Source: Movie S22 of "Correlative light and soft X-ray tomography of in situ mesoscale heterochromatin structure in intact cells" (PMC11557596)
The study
The authors combine light microscopy with soft X-ray tomography of frozen, hydrated cells to study how heterochromatin is arranged in nuclei of HMF3A human mammary fibroblasts, and compare this with drug treatments and polymer simulations.

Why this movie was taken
It is a light-microscopy companion to the frozen-cell imaging, showing the labelled nucleus in a living cell. The HMF3A cell overexpresses GFP-HP1α (green, a heterochromatin protein) and dsRed-TRF1 (red, a telomere protein). Both are merged with bright field (grey) in a single panel. No drug treatment is mentioned. The video covers 60 min; with about 60 distinct frames, the interval is probably near 1 min, but it is not stated. No clock or scale bar is visible in the frames supplied, and whether each frame is one plane or a projection is not stated.

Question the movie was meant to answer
Where do the heterochromatin and telomere labels lie in a living nucleus, and what do their shape and position do over an hour?

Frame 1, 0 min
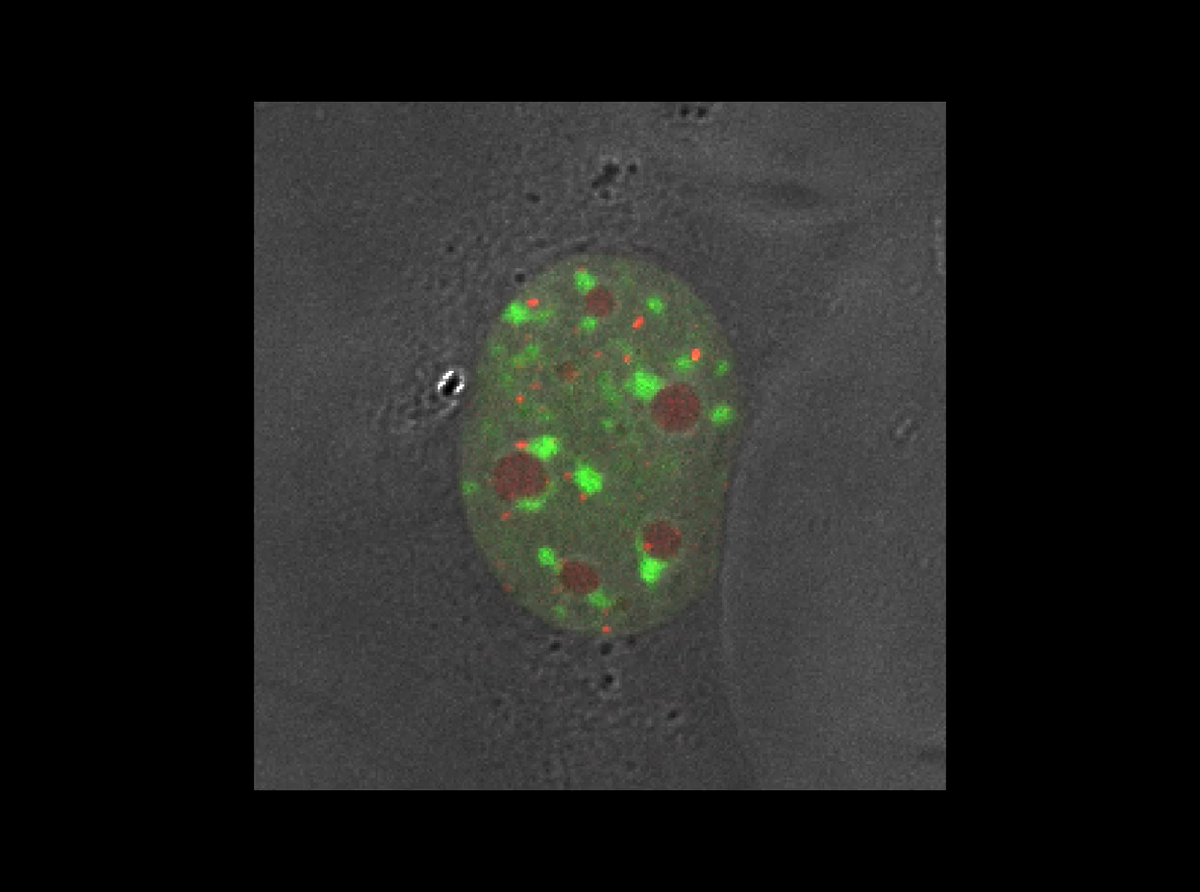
This is a fibroblast nucleus in interphase, with its heterochromatin gathered into compact domains inside a largely open chromatin interior. HP1α binds histone H3 methylated at lysine 9 and pairs with itself, bridging nucleosomes. In other cells individual HP1α molecules exchange within seconds to minutes, so a lasting focus is a maintained state rather than a fixed deposit. TRF1 binds telomeric TTAGGG repeats directly, so its puncta mark chromosome ends. The hour of filming asks whether these domains keep their shape and place, and how far telomeres wander.

At the start, the nucleus is a smooth oval with no condensed chromosomes. GFP-HP1α forms about a dozen bright, irregular foci over a dilute nucleoplasmic pool. Many abut the round bodies that exclude HP1α, almost certainly nucleoli, where silent satellite and rDNA-flanking repeats typically collect; others sit near the nuclear edge or free in the interior. TRF1 marks small puncta, several beside HP1α foci or nucleoli, as expected if some chromosome ends lie close to pericentromeric or acrocentric heterochromatin. Fewer puncta are visible than the cell's telomeres, probably because of clustering, faint signals or a limited focal depth. The diffuse TRF1 signal filling the nucleoli is probably surplus overexpressed protein rather than telomeres.

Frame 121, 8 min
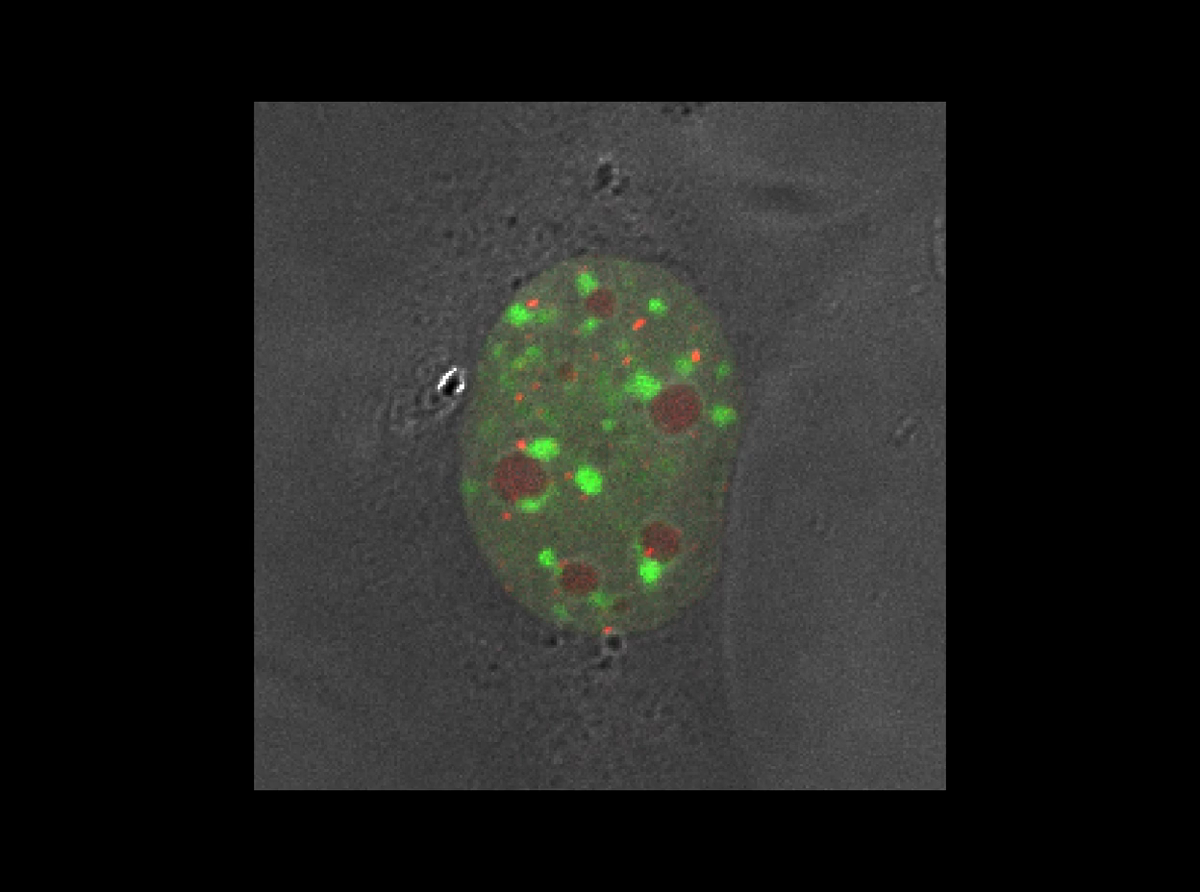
The nucleus is holding its heterochromatin architecture in place: over these 8 minutes, every major HP1α domain keeps its neighbours, and those beside nucleoli stay attached to the same nucleoli. No foci visibly fuse, split or dissolve. The cell is not simply inert, since cytoplasmic granules above and below the nucleus rearrange while its oval outline stays nearly unchanged.

Telomeres are similarly confined. The brightest TRF1 puncta jitter by about their own width or less and keep their HP1α or nucleolar partners, as expected for chromosome ends tethered by their own polymer and by crowded surrounding chromatin. Fainter puncta flicker, which could be small movements out of focus rather than loss of TRF1.

The central HP1α domain looks slightly rounder than at the start, but this is close to frame-to-frame variation. Stable positions do not reveal whether HP1α is exchanging within each focus; that would need photobleaching.

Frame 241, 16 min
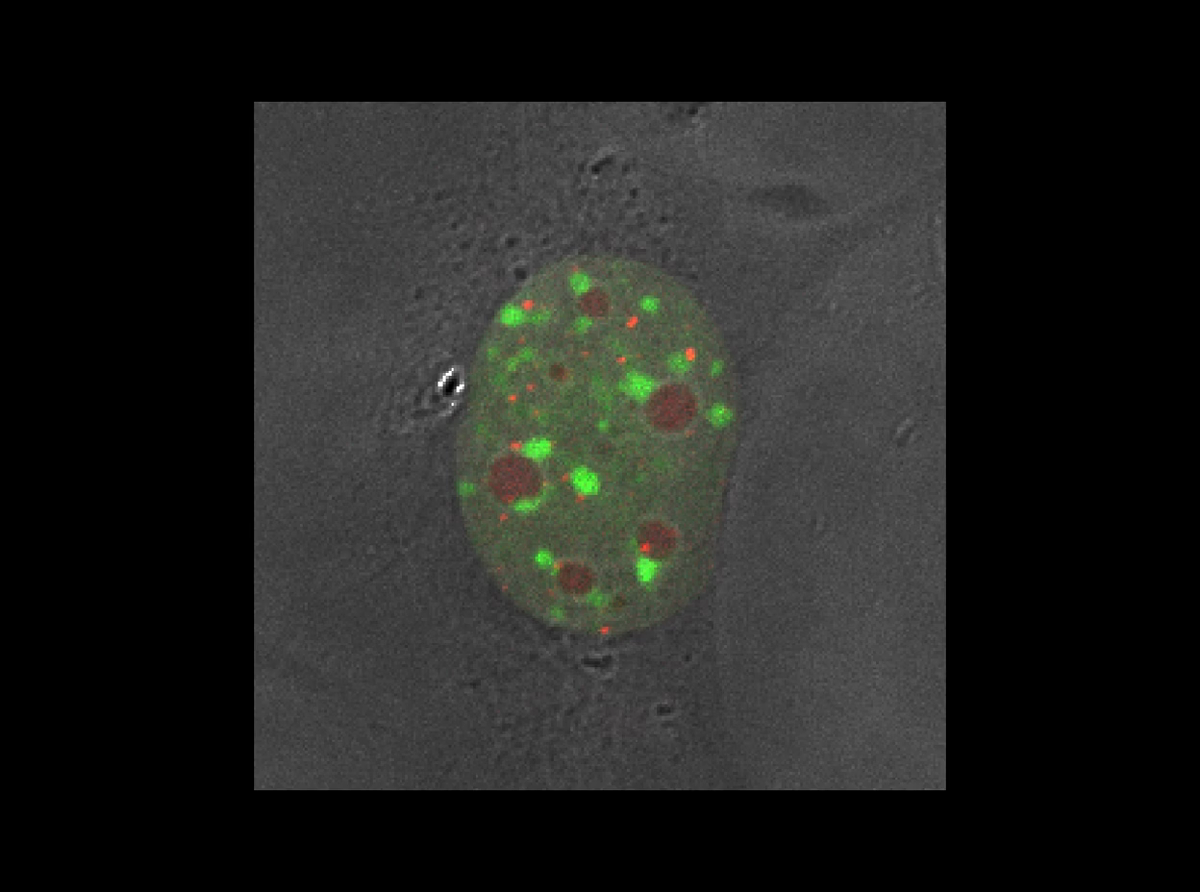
The whole nucleus is shifting slightly within the cell and carrying its chromatin along nearly as a rigid body. HP1α domains, TRF1 puncta and nucleoli all creep gradually the same way, by about 1.6% of the nucleus's width, while the refractile body just outside the nuclear edge stays put, arguing against stage drift. The upper end moves roughly twice as far as the lower, so the drift includes a counterclockwise rotation of about half a degree. In other fibroblasts, actin and microtubule motors move nuclei through LINC complexes in the envelope; that is probable here but not shown.

Much of the apparent telomere displacement therefore belongs to the nucleus and must be subtracted before judging chromatin motion. Relative to their neighbours, the bright TRF1 puncta move by less than half their own width, and HP1α domains keep their nucleolar contacts. The central domain's slight rounding has not progressed, supporting frame-to-frame variation. The granule cluster beyond the upper pole has meanwhile moved farther than any chromatin domain.

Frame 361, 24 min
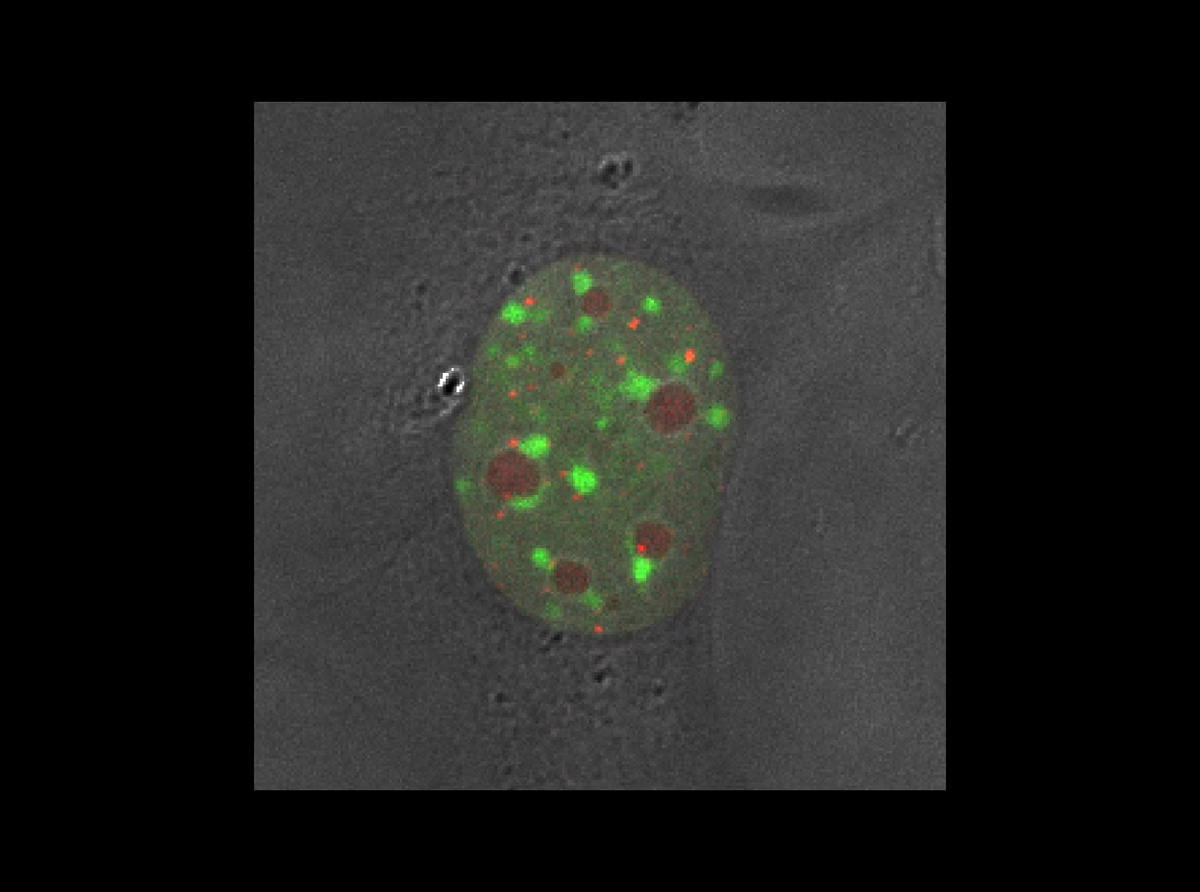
The nucleus is now mainly rotating in place, and its heterochromatin turns with it as one connected body. Over these 8 minutes, domains near the upper pole shift right, those near the lower pole left, the left-hand nucleolus with its HP1α cap rises and the right-hand one barely moves. That is a clockwise turn of about 1.3 degrees, over half of it in a step near 19 min, while the refractile body outside stays fixed. Actin or microtubule forces on the envelope are the likely cause, but neither is labelled.

Chromatin and nucleoli at opposite sides turn by similar angles, suggesting that they are mechanically coupled to each other and to the envelope. The central HP1α domain and the nucleolar caps keep their shapes and contacts, and bright telomeres move with their neighbours. Faint HP1α patches at upper left look less continuous, though a slight focus change could explain this.

A smooth cell border flanking the nucleus's lower right side, either this cell's own margin or an overlapping neighbour's, is creeping toward the nucleus by about 2% of the nuclear width. Cytoplasmic granules around both poles reshuffle independently, so the surrounding cytoplasm is far more fluid than the nuclear interior.

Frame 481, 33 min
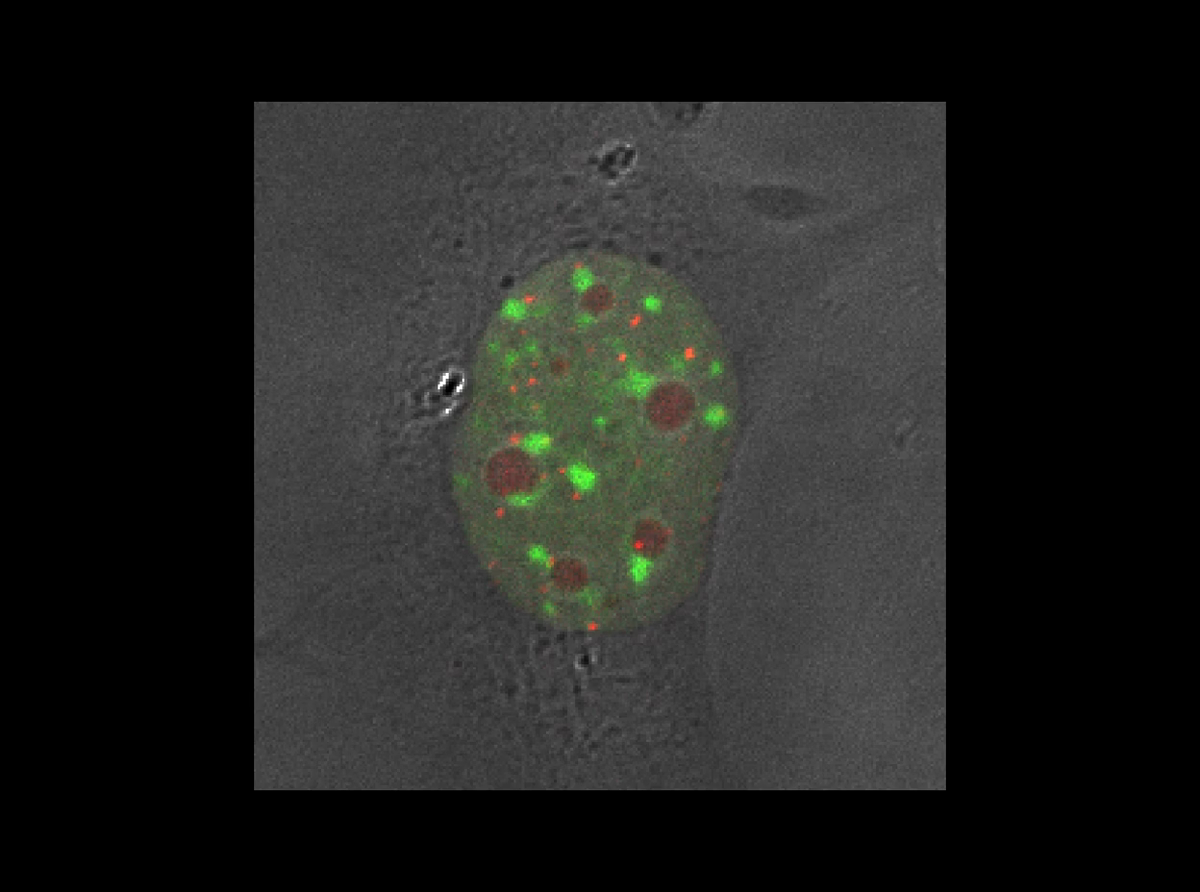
The nucleus is still being repositioned as one body, but the turning has slowed. Its nucleoli, HP1α domains and bright telomeres all creep toward the upper pole by about 1% of the nuclear width, with perhaps another half degree of clockwise rotation. Most domains keep their spacing and nucleolar contacts. The nuclear edge beside the refractile body begins to flatten, and the border along the lower right side creeps a little closer, so the nucleus may be squeezed gently from both flanks.

Against the shared motion, the telomere at the lower nuclear edge drifts along the edge, ending about half a punctum width farther than the nearby nucleolus has moved; part of that is the rotation itself. This modest excursion fits a constrained chromosome end exploring slack in its chromatin or moving with the envelope, though neither is shown.

HP1α weakens by about 12% at the domain beside the right-hand nucleolus, while two domains on that nucleolus's far flank brighten by 15–20% and the central one is steady. A faint TRF1 punctum also becomes visible beside the lower-right nucleolus. Opposite changes around one nucleolus suggest a small tilt or focus shift better than heterochromatin loss or telomere recruitment. The granule cluster beyond the upper pole has meanwhile rearranged.

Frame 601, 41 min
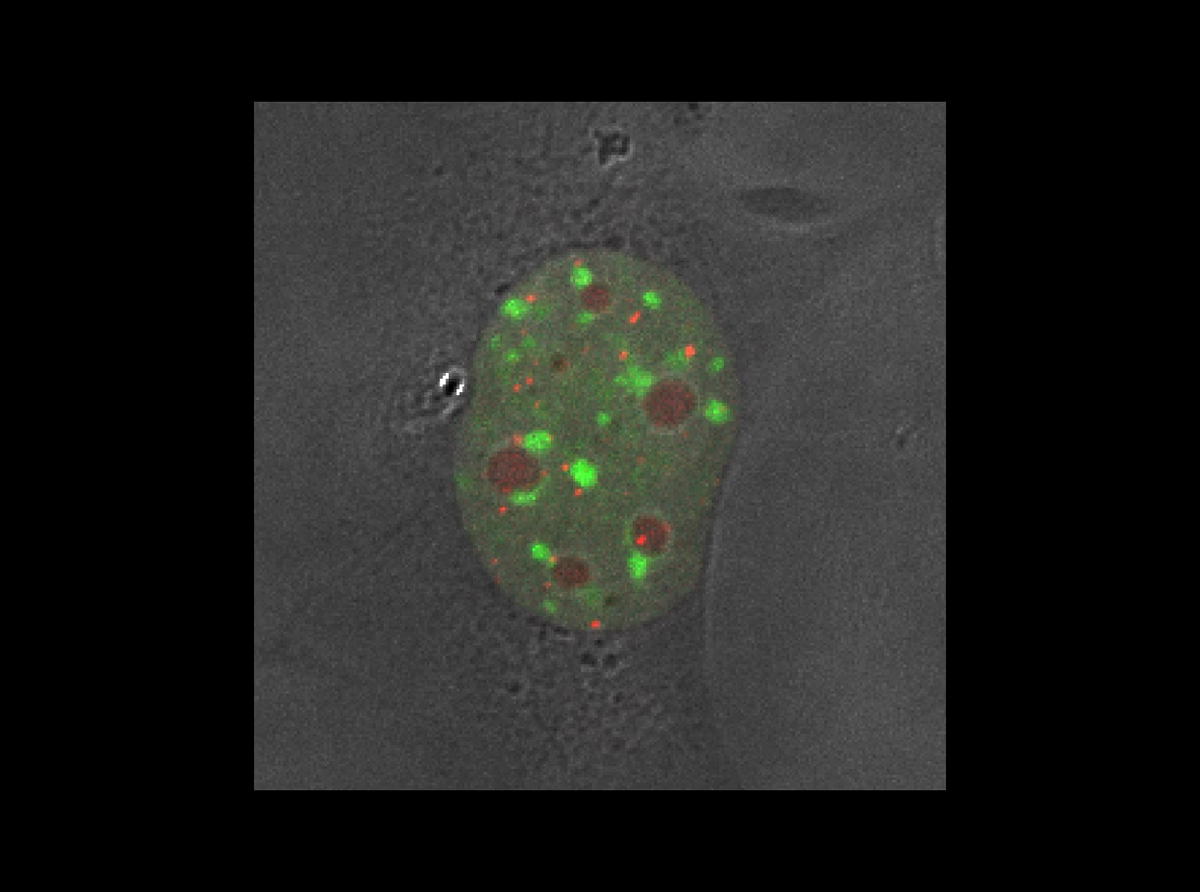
The nucleus keeps turning and then swings back, and its heterochromatin is still carried as one connected body. Clockwise rotation continues by about half a degree until roughly 37 min, then reverses by about one degree counterclockwise by 41 min. Nucleoli, HP1α domains and bright telomeres also creep toward the upper pole by about another 1% of the nuclear width. Such a reversal is what opposing, fluctuating forces on the envelope would probably produce, though no cytoskeleton is labelled.

Two neighbouring telomeres at upper left, until now about two and a half punctum widths apart, begin to draw together and end about two widths apart. The telomere at the lower edge moves with its nearby nucleolus, so its earlier independent drift has not continued. The bright telomere in the lower-right nucleolus also holds its place to within its own width.

HP1α beside the right-hand nucleolus weakens further and looks more broken up, but the domain remains attached. Because the domains on that nucleolus's far flank stay bright and the granule cluster beyond the upper pole changes contrast, a focus shift probably contributes, and heterochromatin loss is not established. The border beside the lower right of the nucleus creeps closer, and granules below the nucleus keep rearranging.

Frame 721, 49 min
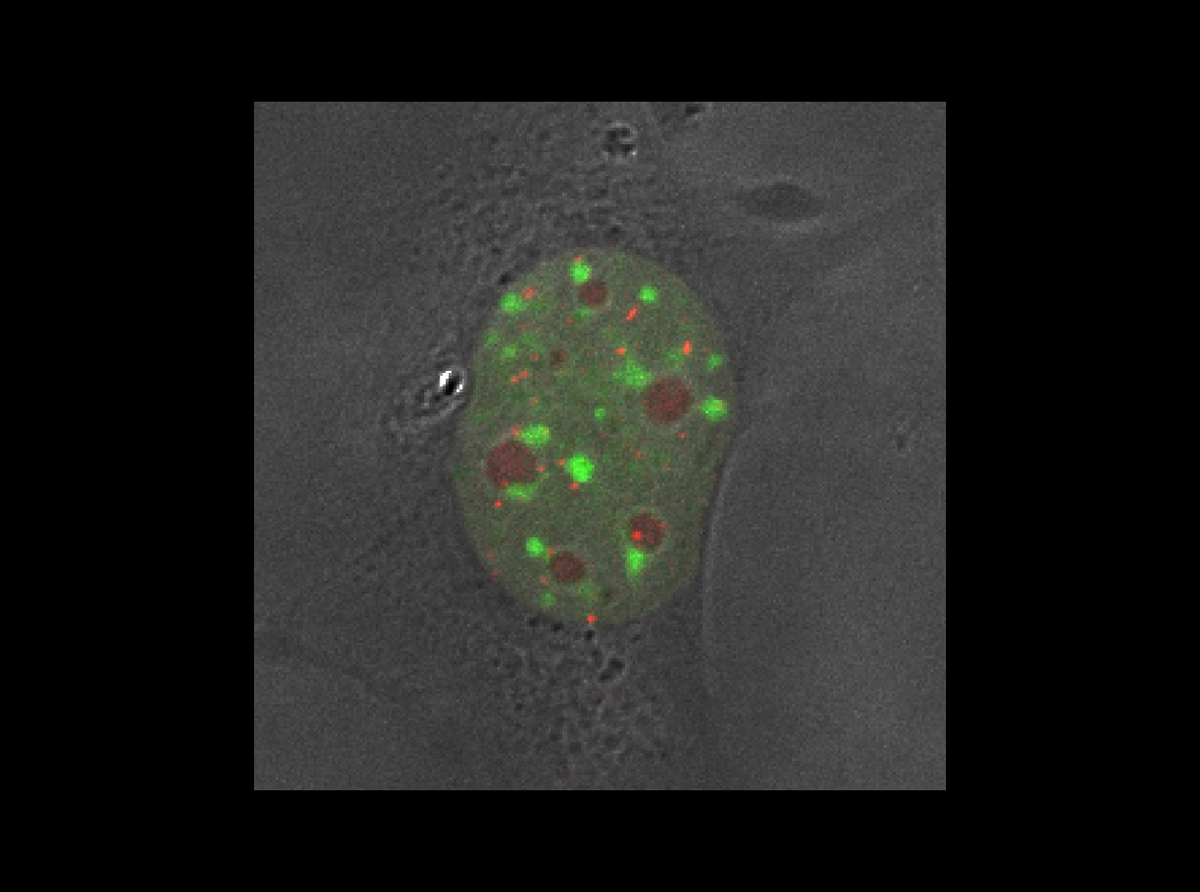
The nucleus is being pulled again, now toward its upper left, and its heterochromatin still travels as one connected body. Nucleoli, HP1α domains and telomeres move together by about 2% of the nuclear width, much of it in the last two minutes, while the refractile body outside stays fixed. Clockwise turning of about half a degree has resumed. The nuclear edge beside the refractile body does not follow the chromatin fully, so the envelope is now visibly indented there, while the lower right edge, flanked by the encroaching cell border, has flattened. Uneven pace is what fluctuating cytoskeletal pulls on the envelope would probably produce.

One local motion exceeds this shared drift: the two converging telomeres at upper left close by roughly another half punctum width and almost touch optically, though both spots are still resolved. Constrained chromatin jiggling could explain that without telomere fusion.

The HP1α arc beneath the left-hand nucleolus remains clear. The domain beside the right-hand nucleolus keeps its contact but is now about a third dimmer than at the start, while the central domain has kept its brightness. Domains on the far flank of the same nucleolus are brighter than at the start, so tilt or focus remains likelier than local HP1α loss.

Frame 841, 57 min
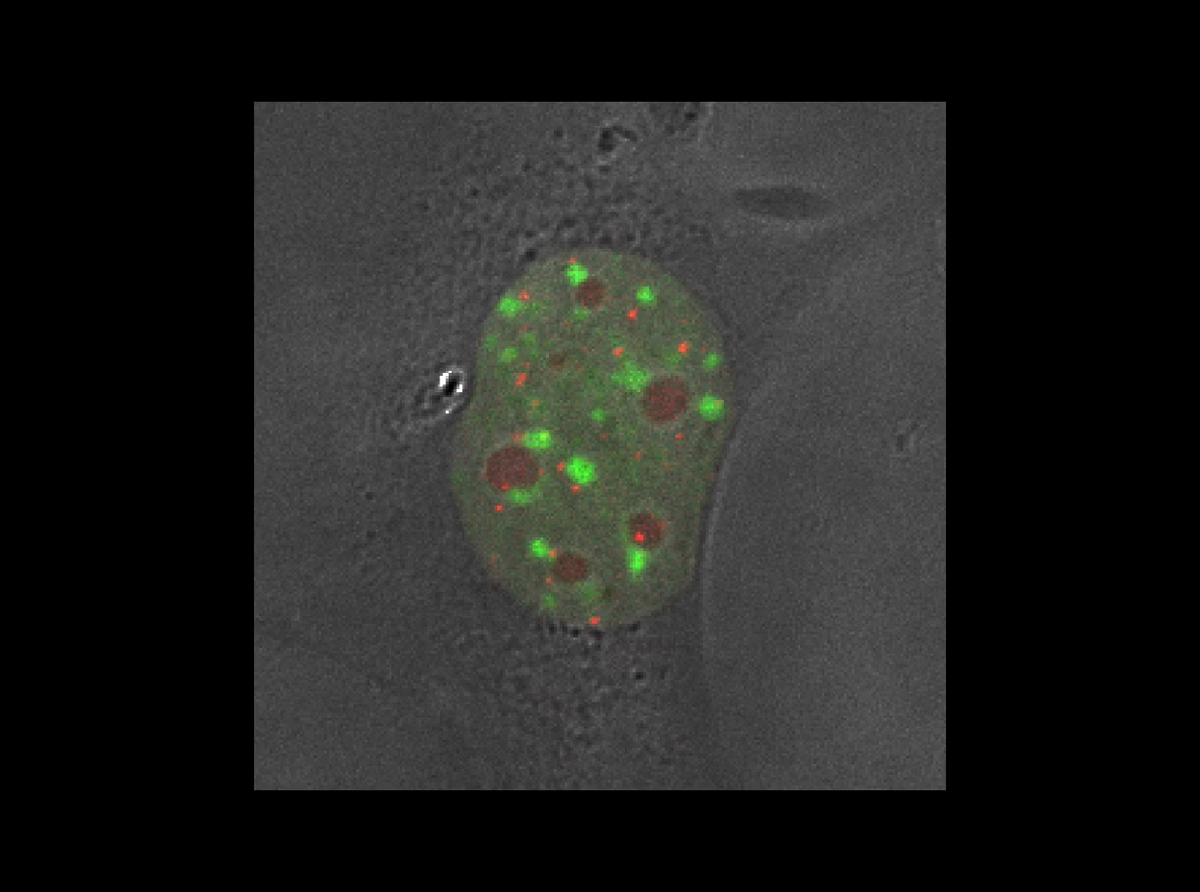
The nucleus has reversed its turn, and its heterochromatin and telomeres swing back with it. Nucleoli and HP1α domains near the upper pole move left, those near the lower pole move right, the left side sinks and the right side rises slightly. That is a counterclockwise turn of about 1 to 1.5 degrees, mostly in the first few minutes, while the refractile body outside stays fixed. This repeats the swing back near 41 min and undoes most of the clockwise turn that built up by 37 min. Shifting balances of cytoskeletal force on the envelope would probably produce such rocking.

The two upper-left telomeres complete their approach and stay optically merged as one elongated spot from about 53 min, so their meeting is no flicker, though a shared focus spot does not prove contact. The lower of the two has made most of the journey, climbing nearly two punctum widths through its surroundings since the start, the largest local telomere excursion in this nucleus.

The HP1α arc beneath the left-hand nucleolus dims modestly but stays attached; focus or bleaching could explain that. After nearly an hour, the major HP1α domains still keep their nuclear neighbours, while granules around both poles have again been rearranged.

